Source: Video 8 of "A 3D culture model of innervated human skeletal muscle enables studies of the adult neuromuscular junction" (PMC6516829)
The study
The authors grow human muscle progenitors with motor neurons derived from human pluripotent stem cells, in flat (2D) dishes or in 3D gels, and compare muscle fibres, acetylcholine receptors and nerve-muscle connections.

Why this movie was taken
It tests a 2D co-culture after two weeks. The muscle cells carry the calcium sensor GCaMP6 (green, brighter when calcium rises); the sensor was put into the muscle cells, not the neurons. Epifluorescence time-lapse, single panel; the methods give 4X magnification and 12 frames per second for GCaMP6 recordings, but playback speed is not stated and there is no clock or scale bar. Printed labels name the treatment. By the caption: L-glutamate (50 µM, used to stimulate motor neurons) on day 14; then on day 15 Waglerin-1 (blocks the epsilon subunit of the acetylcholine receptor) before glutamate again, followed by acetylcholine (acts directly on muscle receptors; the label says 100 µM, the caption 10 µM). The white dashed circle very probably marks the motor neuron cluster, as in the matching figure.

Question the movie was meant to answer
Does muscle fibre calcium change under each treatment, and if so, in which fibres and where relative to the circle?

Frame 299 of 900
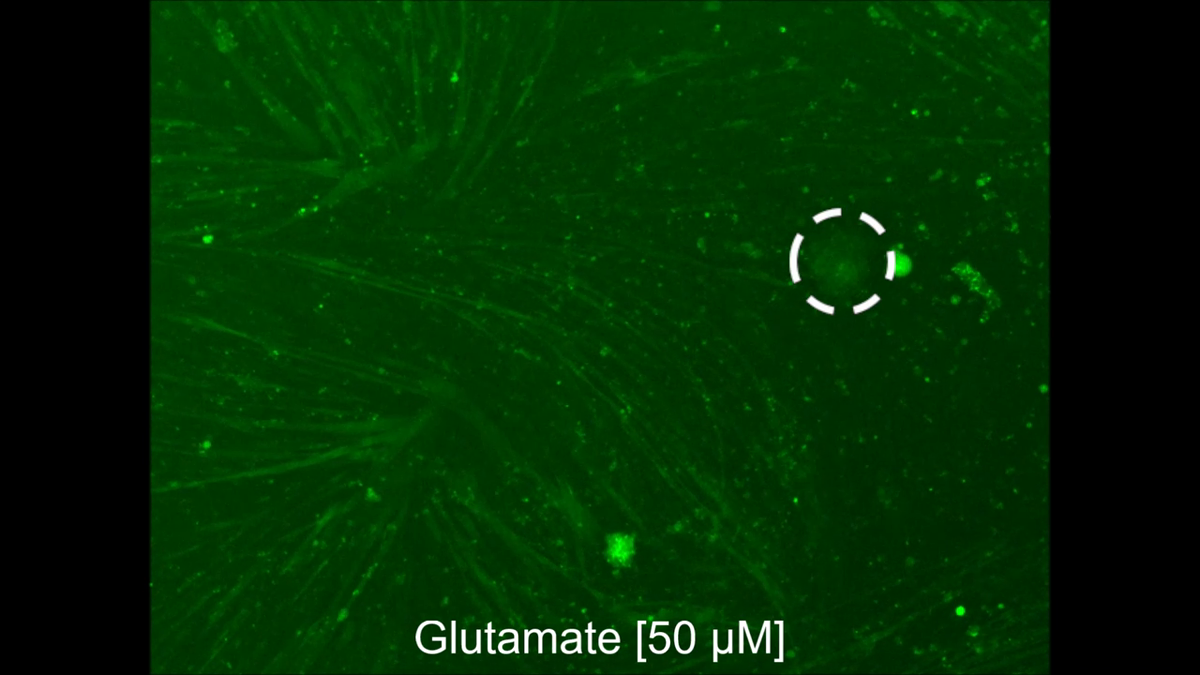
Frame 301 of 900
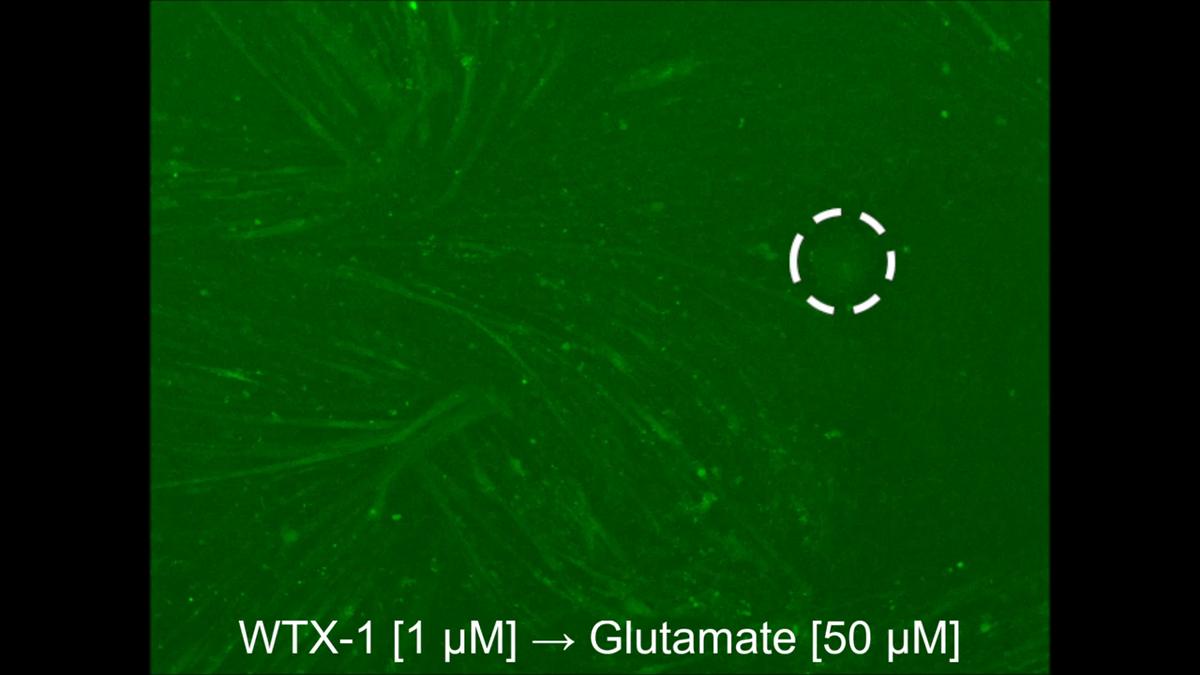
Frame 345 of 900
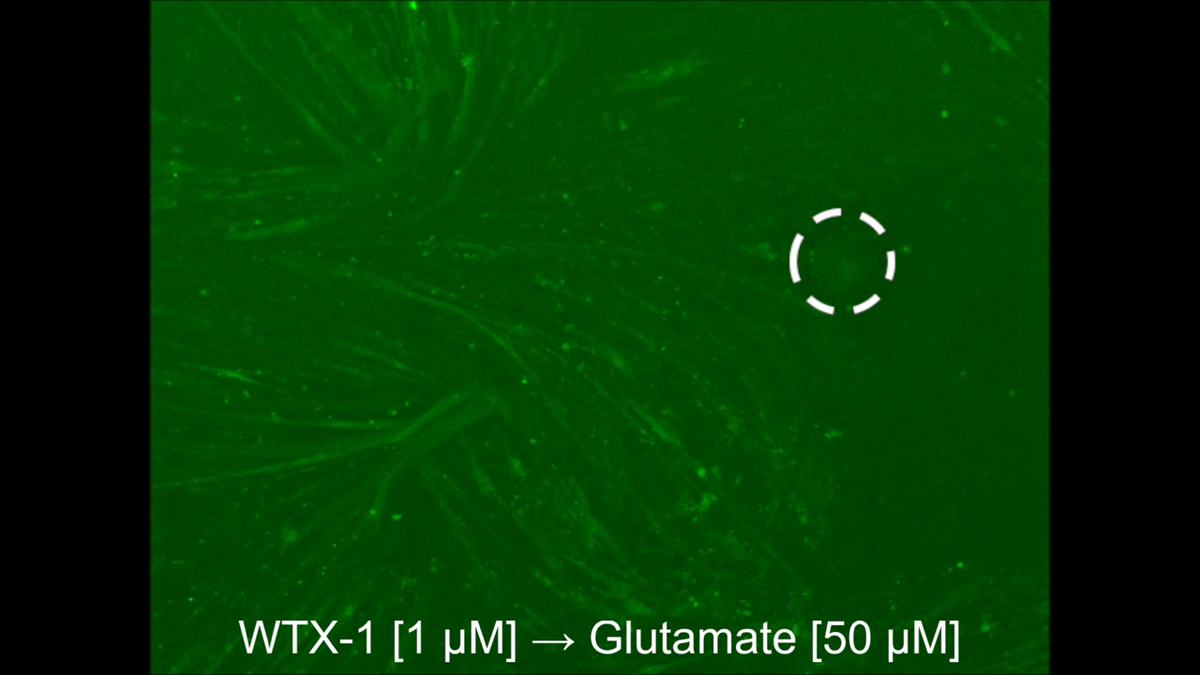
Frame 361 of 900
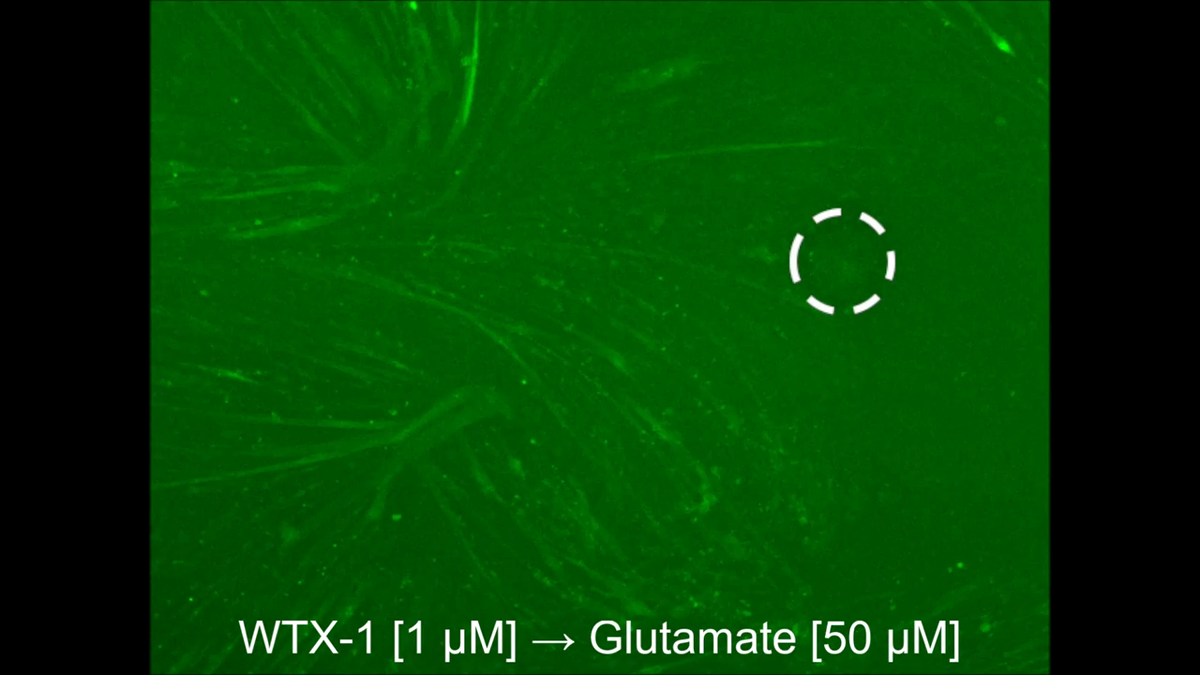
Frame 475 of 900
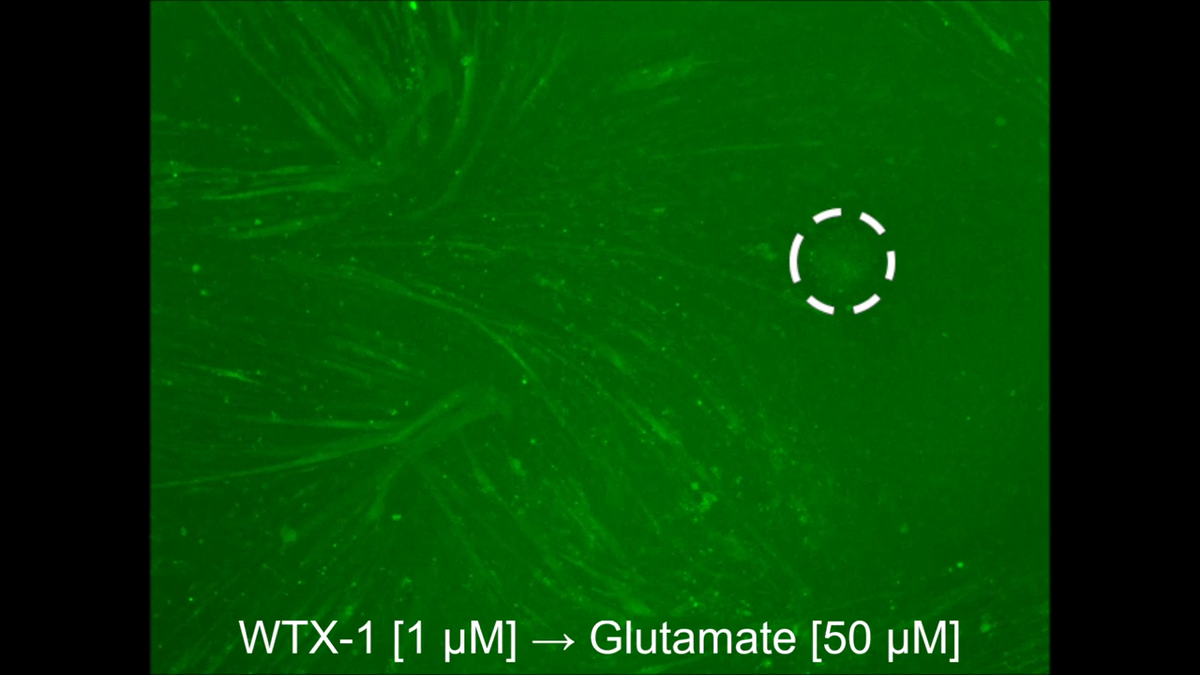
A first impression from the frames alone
A few fibres fire one after another despite Waglerin-1. Seen: single fibres rise and fall with different onsets and durations while most of the field stays quiet, and responders lie both near and far from the circle. Established: Waglerin-1 targets epsilon-containing receptors and spares the gamma form. Inference: they may be fibres innervated through gamma receptors, or fibres driven by incomplete block, by muscle glutamate receptors, by mechanical disturbance or by spontaneous release. Onset coincides with apparent fluid addition, so the cause is open.

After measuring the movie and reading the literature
A few muscle fibres light up despite blocker
In one flat human nerve-muscle culture treated with a blocker of adult-type receptors, 7 of 7 named muscle fibre segments showed real, staggered calcium rises when glutamate was added, but whether glutamate, nerves or just the added liquid caused them cannot be told from the movies.

What is missing comes first. No 2D vehicle, 2D muscle-only or 2D tubocurarine recording is published, so the cause cannot be tested here. The finding rests on one culture and one addition.

The calcium rises are real. After subtracting local background, 7 of 7 named segments (six elongated fibre segments and the compact upper-right strand) rise by 11 to about 64 grey levels, with onsets from frame 347 to 365 and above-half durations from 28 to 92 frames where compared. A seventh elongated component was discarded as not calcium. There is no drift, no responder in the baseline, and all seven respond again to acetylcholine, almost together. They are a minority: 6.6% of acetylcholine-responsive pixels pass threshold, 13% nearest the circle and 4-9% beyond, without steady fall-off.

On day 14, glutamate without Waglerin raised 0 of these 7 segments. The test is sensitive: the same transients added to day-14 frames are recovered in 7 of 7 at half size and 6 of 7 at quarter size. A blocker should not create responders, so something else differed: the way liquid was added, a wash, culture age or spontaneous activity.

The first onset coincides with a disturbance at frame 347, when floating specks vanish and background jumps. In Video 6, HBSS alone evoked sparse transients: 9 of 10 largest regions start soon after the addition, 7 of them quiet beforehand. That culture is 3D and innervated, so neurons may mediate it. Against a muscle-only effect of fluid or glutamate, muscle without neurons in Video 3 gave 0 of 4 addition-locked regions. Onset order does not help: it fits distance from the upper-right corner and from the neurons equally (rho 0.71, p 0.07 for both).

The paper reports very few 2D connections and no calcium change with Waglerin in 2D, and describes Waglerin-refractory fibres in 3D. The figure of this field omits the Waglerin segment. Gamma protein is present in 2D, but epsilon transcript also rises in 2D co-culture, so receptor type is open. Another group found glutamate-induced contraction in 2 of 12 flat cultures.

I favour a response to the addition itself (about 45%), acting through muscle or neurons, over nerve-driven gamma transmission (about 25%). What is new is small: a few responders in a segment the paper does not plot. Vehicle, glutamate, then glutamate with tubocurarine, with identical pipetting in 2D cultures with and without neurons, would decide.

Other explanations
1) Glutamate-driven transmission through Waglerin-insensitive gamma receptors (about 25%). For: gamma protein is present in 2D and no motor-neuron-dependent change in epsilon protein was seen in 2D; Waglerin-refractory fibres reported in 3D and 26 components still responding in Video 9 against 35 before (first count rests on five baseline frames); nearest bin highest (13%); onset earlier nearer the cluster (rho 0.71, p 0.07). Against: 0 of 7 on day 14 without blocker; epsilon transcript does rise in 2D co-culture (Figure 4-figure supplement 1B), so receptors need not be all gamma; AChR clusters rare and not co-localised with neurites in 2D.
2) Spontaneous activity (about 12%). Videos 3 and 6 contain transients unrelated to addition; but 0 in this movie's day-15 baseline and all 7 onsets within about 20 frames.
3) Incomplete block of epsilon receptors (about 7%). One dose, 1 uM for 10 min; no dose control.
4) Muscle glutamate receptors (about 6%). Against: 0 of 4 regions addition-locked in 3D muscle-only glutamate; 2D muscle untested.
5) Lighting, focus or display artefact (under 5%). The field brightening is artefactual or background; local subtraction, no drift and fibre-specific time courses exclude it for the named segments. Display gain may differ between days (D14/D15 static pattern r = 0.16), but quarter-size transients would still be recovered in 6 of 7.

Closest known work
Nearest: PMC6516829 (the source, opened). Same: few glutamate-responsive fibres in 2D; Waglerin-refractory fibres in 3D, attributed to receptors that have not switched. Left as new: 7 traced segments responding in the 2D Waglerin segment while 0 of the same 7 respond on day 14, and the observation that HBSS alone evokes sparse transients in Video 6.
PMC9738074 (opened): glutamate-induced contraction in 2 of 12 flat human co-cultures, stopped by tetrodotoxin. Same: sparse glutamate response in flat culture. Differs: no Waglerin, contraction not calcium.
PMC11222430 (opened for keywords only): hiPSC neuromuscular calcium model; no relevant glutamate or blocker passage returned.
PMC9286833 (not opened; search summary): Piezo1 in mouse myotubes, a lead only. Steinbeck et al. 2016 is cited by the source; not found in search.

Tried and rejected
Raw brightness rejected: the whole field steps at 301, 347, 361 and 603. Component at (904,530) rejected as not calcium. Two day-14 elongated components rejected as fibre responses. Compact spots not counted, except the upper-right strand, whose transient decays and which responds to acetylcholine. Onset order as evidence for a pipette-side front rejected: it fits distance from the neuron cluster equally well. Matching the order to acetylcholine onset gave rho 0. Searches for pipetting-evoked calcium in myotubes and for Waglerin on gamma receptors gave no direct test.

